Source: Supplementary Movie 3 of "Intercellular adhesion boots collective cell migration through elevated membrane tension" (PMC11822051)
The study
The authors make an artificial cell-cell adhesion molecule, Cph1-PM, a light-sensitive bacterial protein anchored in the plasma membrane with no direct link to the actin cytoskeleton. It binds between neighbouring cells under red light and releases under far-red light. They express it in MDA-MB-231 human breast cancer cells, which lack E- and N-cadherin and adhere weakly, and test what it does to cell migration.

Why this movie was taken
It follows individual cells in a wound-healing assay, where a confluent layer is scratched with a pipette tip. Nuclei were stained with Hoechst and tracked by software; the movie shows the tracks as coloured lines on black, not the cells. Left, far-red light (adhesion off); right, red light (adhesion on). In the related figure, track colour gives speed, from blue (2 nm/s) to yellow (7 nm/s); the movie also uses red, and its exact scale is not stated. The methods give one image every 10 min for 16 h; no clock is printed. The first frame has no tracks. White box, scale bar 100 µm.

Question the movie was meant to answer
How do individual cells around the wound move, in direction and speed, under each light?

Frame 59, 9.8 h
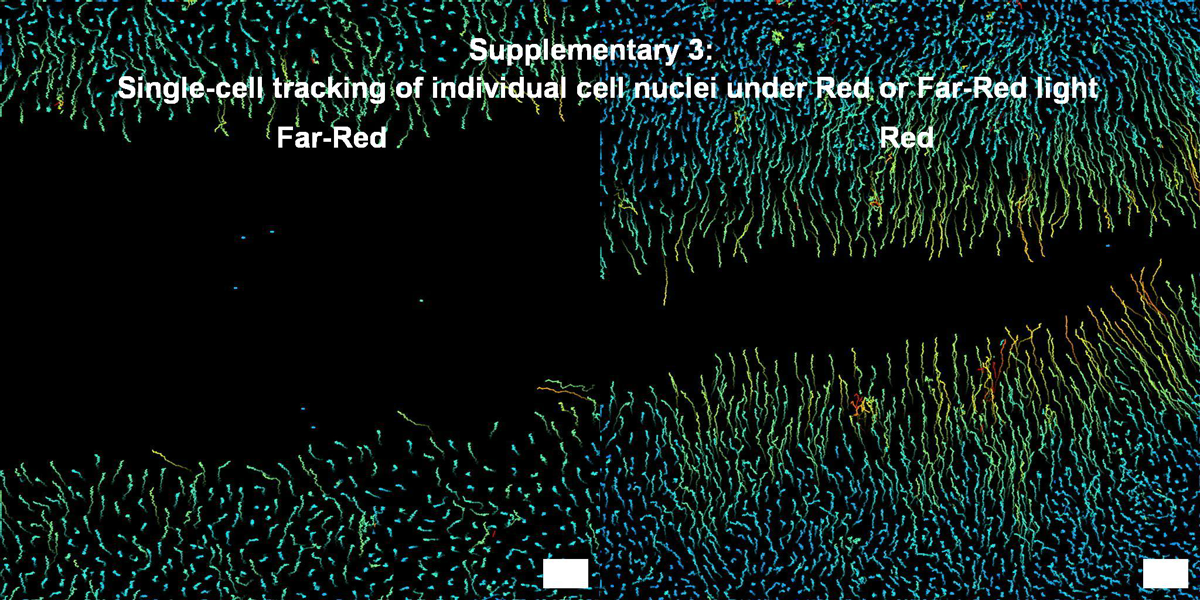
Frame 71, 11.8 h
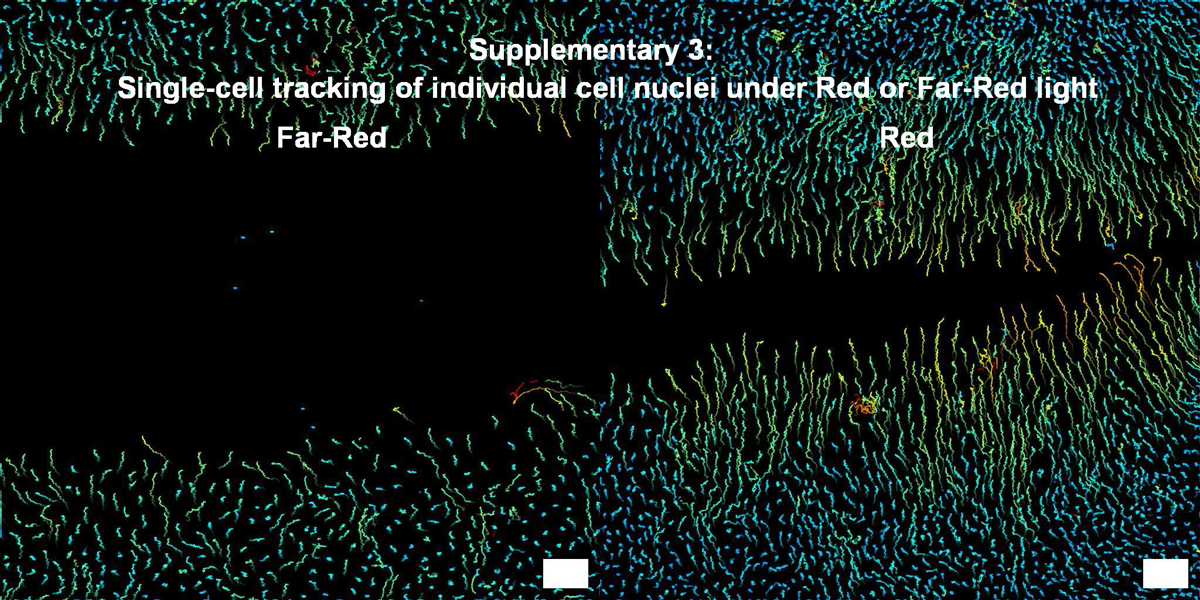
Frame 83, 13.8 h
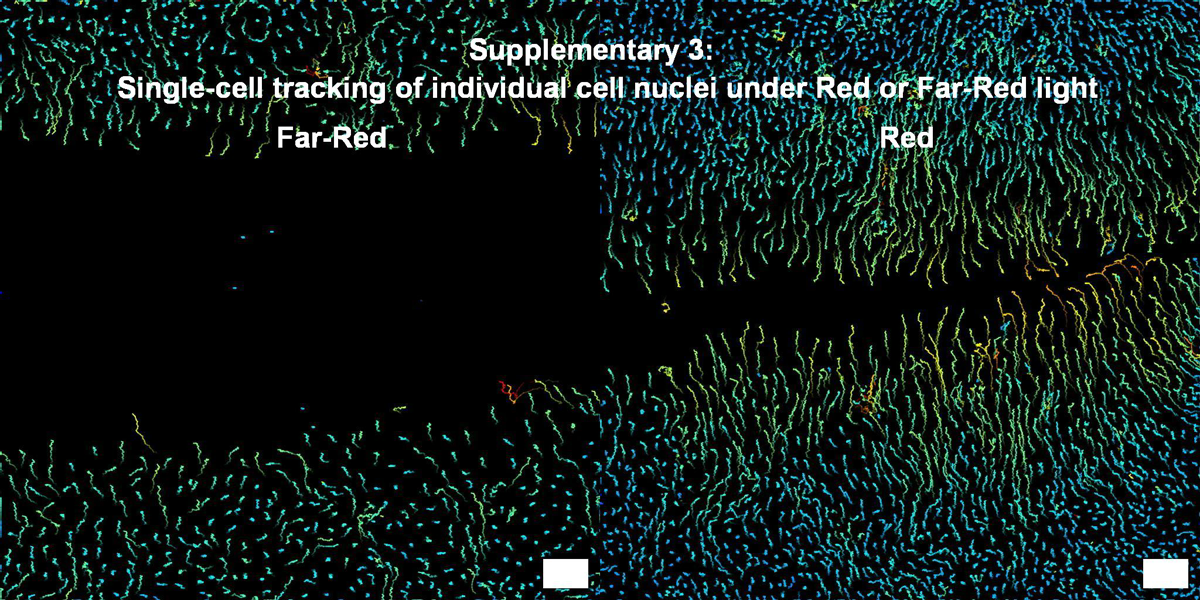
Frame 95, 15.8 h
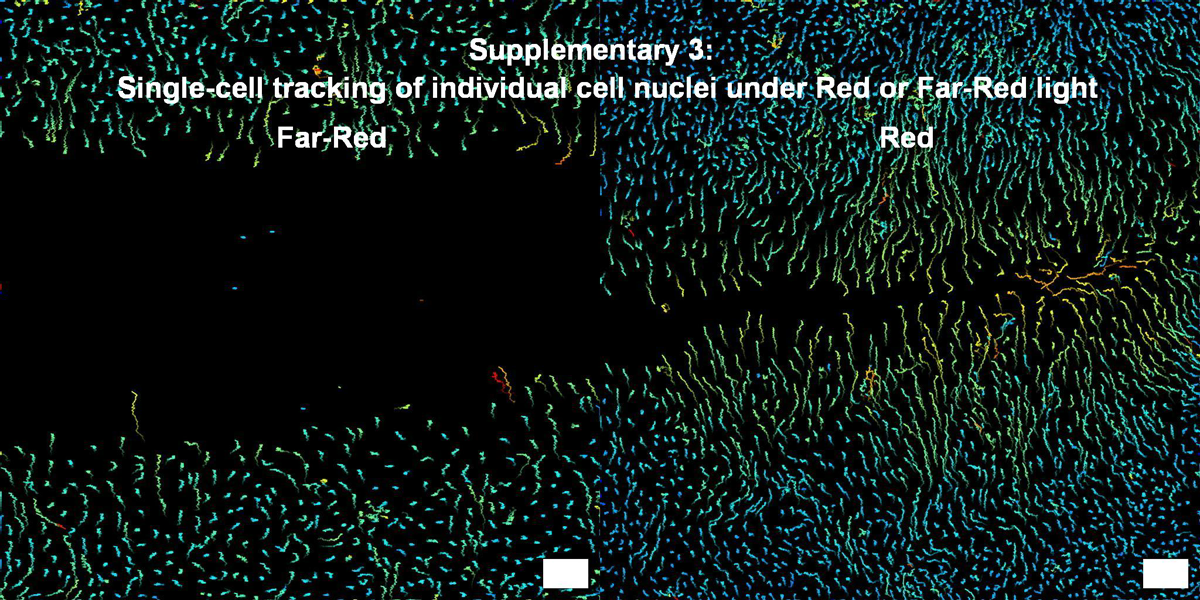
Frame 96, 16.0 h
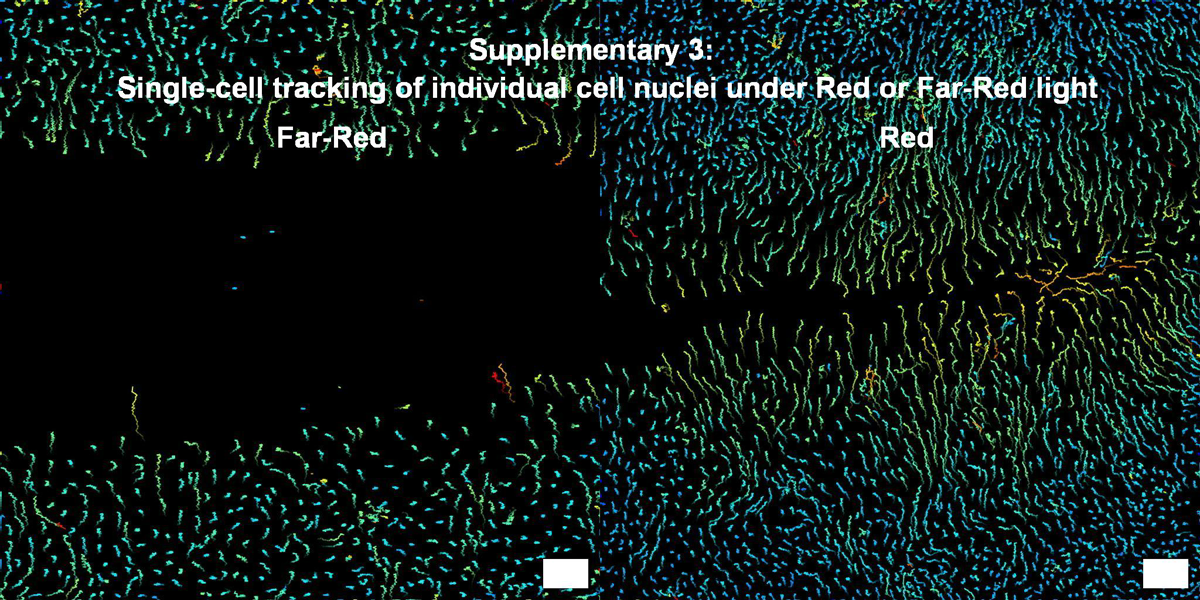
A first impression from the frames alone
The closing seam works like a zipper: leaders turn along it in sequence and stream toward the open gap. Seen: the first leader hooks at about 10.3 h. By 12.8-13.8 h several lower leaders bend sideways together, and by 15-16 h the turning region has moved a few hundred micrometres along the wound. My rough estimate is about 300 µm in 5-6 h, or 15 nm/s, faster than any single seam cell (4-6 nm/s). The place of turning therefore moves along the front rather than travelling with one cell. Some leaders bend while the facing nucleus is still about 40-60 µm away. Inference: lamellipodial contact inhibition could redirect them, with Cph1-PM passing the turn to neighbours. A simpler reading is that the gap is a wedge whose contact point moves quickly by geometry, and leaders that already leaned toward the open side because of margin curvature keep that sideways component once the forward path is blocked. The movie does not separate active redirection from this passive deflection.

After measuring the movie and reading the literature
Some wound-edge cells turn sideways where fronts meet
In one wedge-shaped wound closing in an adhesive cancer-cell sheet, front cells of the lower sheet lost most of their forward motion near the opposing cells, and about half turned sideways toward the part still open, roughly in the order in which the fronts came together.

Three tests this claim needs cannot be run here: a membrane label to show contact, a parallel-sided gap, and a closing far-red seam with tracked nuclei. So the turning is seen, while its cause and any need for the adhesion molecule are untested.

The red-light gap is a wedge that shuts first on the right. I rebuilt cell paths from the moving track tips. Of 19 lower front-row track pieces on the right that came within 75 µm of an opposing nucleus, 11 turned by more than 50° and 8 did not. All 10 whose direction was measured turned left, toward the open gap. The place of turning steps leftward in five cells, from x=538 px at 10.3 h to 414 at 13.0 h, with several out of order. Its speed is loose: 29 nm/s for those five, 10 nm/s for all detected turns, against 18 nm/s for the contact point. Only three of eight cells then travelled more than 60 µm along the seam.

The first reader asked whether sideways speed rises. Aligned to contact, without selecting turners, first-row leftward speed rises from 2.15 to 3.67 nm/s in 8 of 8 lower leaders, two of them hardly, while forward speed falls from 5.88 to 0.77. Sixteen uncontacted leaders do not change (p=0.90). That goes beyond passive deflection for the first row. Adding the second row removes the gain (p=0.67), and upper leaders mostly stop, losing an opposite lean. Both fit passive blocking.

Nothing requires a relay. Turn time follows contact time moderately (rho 0.55). Distance at turning grows over the first six cells (46 to 73 µm), which a relay could explain, but then shrinks to 27-53 µm in most later cells, and followers do not join.

My reading (inference, about 65%) is ordinary contact redirection: forward motion is blocked, and some first-row cells spend remaining motility toward free space, in an order set by geometry. Passive deflection alone keeps about 22%.

Repeat evidence is weak. Movie 7 red with oleic acid shows late leftward seam motion, but its far-red half is as noisy. The other four opened movies could not test it.

The source text, Figs 1 and 5 and Supplementary Fig. 2 do not discuss it; Supplementary Figs 1, 4 and 8 were not viewed. The nearest opened paper is tissue streaming at tri-tissue collisions (PMC9276766). What is left as new is a small measurement from one field.

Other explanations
1. Passive deflection: forward motion lost, earlier sideways lean kept (about 22% as the whole story). For: pooled rows 0-1 show exactly this, p=0.67; upper leaders lose forward speed with no sideways gain; two of 8 first-row cells barely change. Against: the first-row mean rises 1.7-fold, 8 of 8.
2. Relay of the turn between neighbours through Cph1-PM (about 5%). For: distance at turn grows over the first six (46, 51, 56, 69, 73, 73 µm). Against: the seventh falls to 50 and seven later ones to 27-53 µm; turns are partly out of order; fitted turn speed does not exceed contact speed (10 vs 18 nm/s), although the five ordered cells alone give 29; followers' leftward speed falls from about 2-3 to 1-1.6 nm/s. The movies do not exclude it.
3. Entrainment or pull between the two sheets, or drift of the sheet (about 5%). For: both sheets' leaders shift left at contact (11 of 14 upper, 8 of 8 lower). Against: uncontacted leaders do not change, and the upper shift can be arrest alone.
4. Track-linking swaps in the crowded seam (about 3%). Against: smooth step-by-step paths in several neighbours. Some segments may still be swaps or splits (1203 and 3001).

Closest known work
Nearest opened: PMC9276766 (passages), colliding tissue sheets. At tri-tissue collisions the inner tissue streams between the outer ones and moves faster than its neighbours (7 of 14 experiments). Same: cells between converging tissues move along remaining free space. Differs: three tissues, whole-tissue stream, raised speed; here two fronts of a cadherin-poor cancer line, single first-row cells, total speed falling.
PMC2927909 (passages), contact inhibition review. Same: direction changes on contact. Differs: no seam sequence.
Abstracts only, not opened: PMC6396918, keratocytes turn before touching; PMC7614165 and PMC7008250, zippering as a moving fusion point, by junction shortening and not leader turning.
Left as new: measured sideways speed-up and rough order of turning of front-row cells along one closing scratch. Searches covered titles and abstracts only.

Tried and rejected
Relay between neighbours: followers do not join, later turn distances shrink. Passive deflection as the whole account for the first row, though it fits pooled rows 0-1. A two-sided zipper: upper leaders turn either way or stop. Turn-triggered averages, because they select for sideways motion. Movie 2 as the phase image of the same field: different field. Turns far from contact (for example x=64 at 236 µm) set aside as wandering or slowing cells. Fit of all turns includes a spurious one at frame 48 (cell 496).

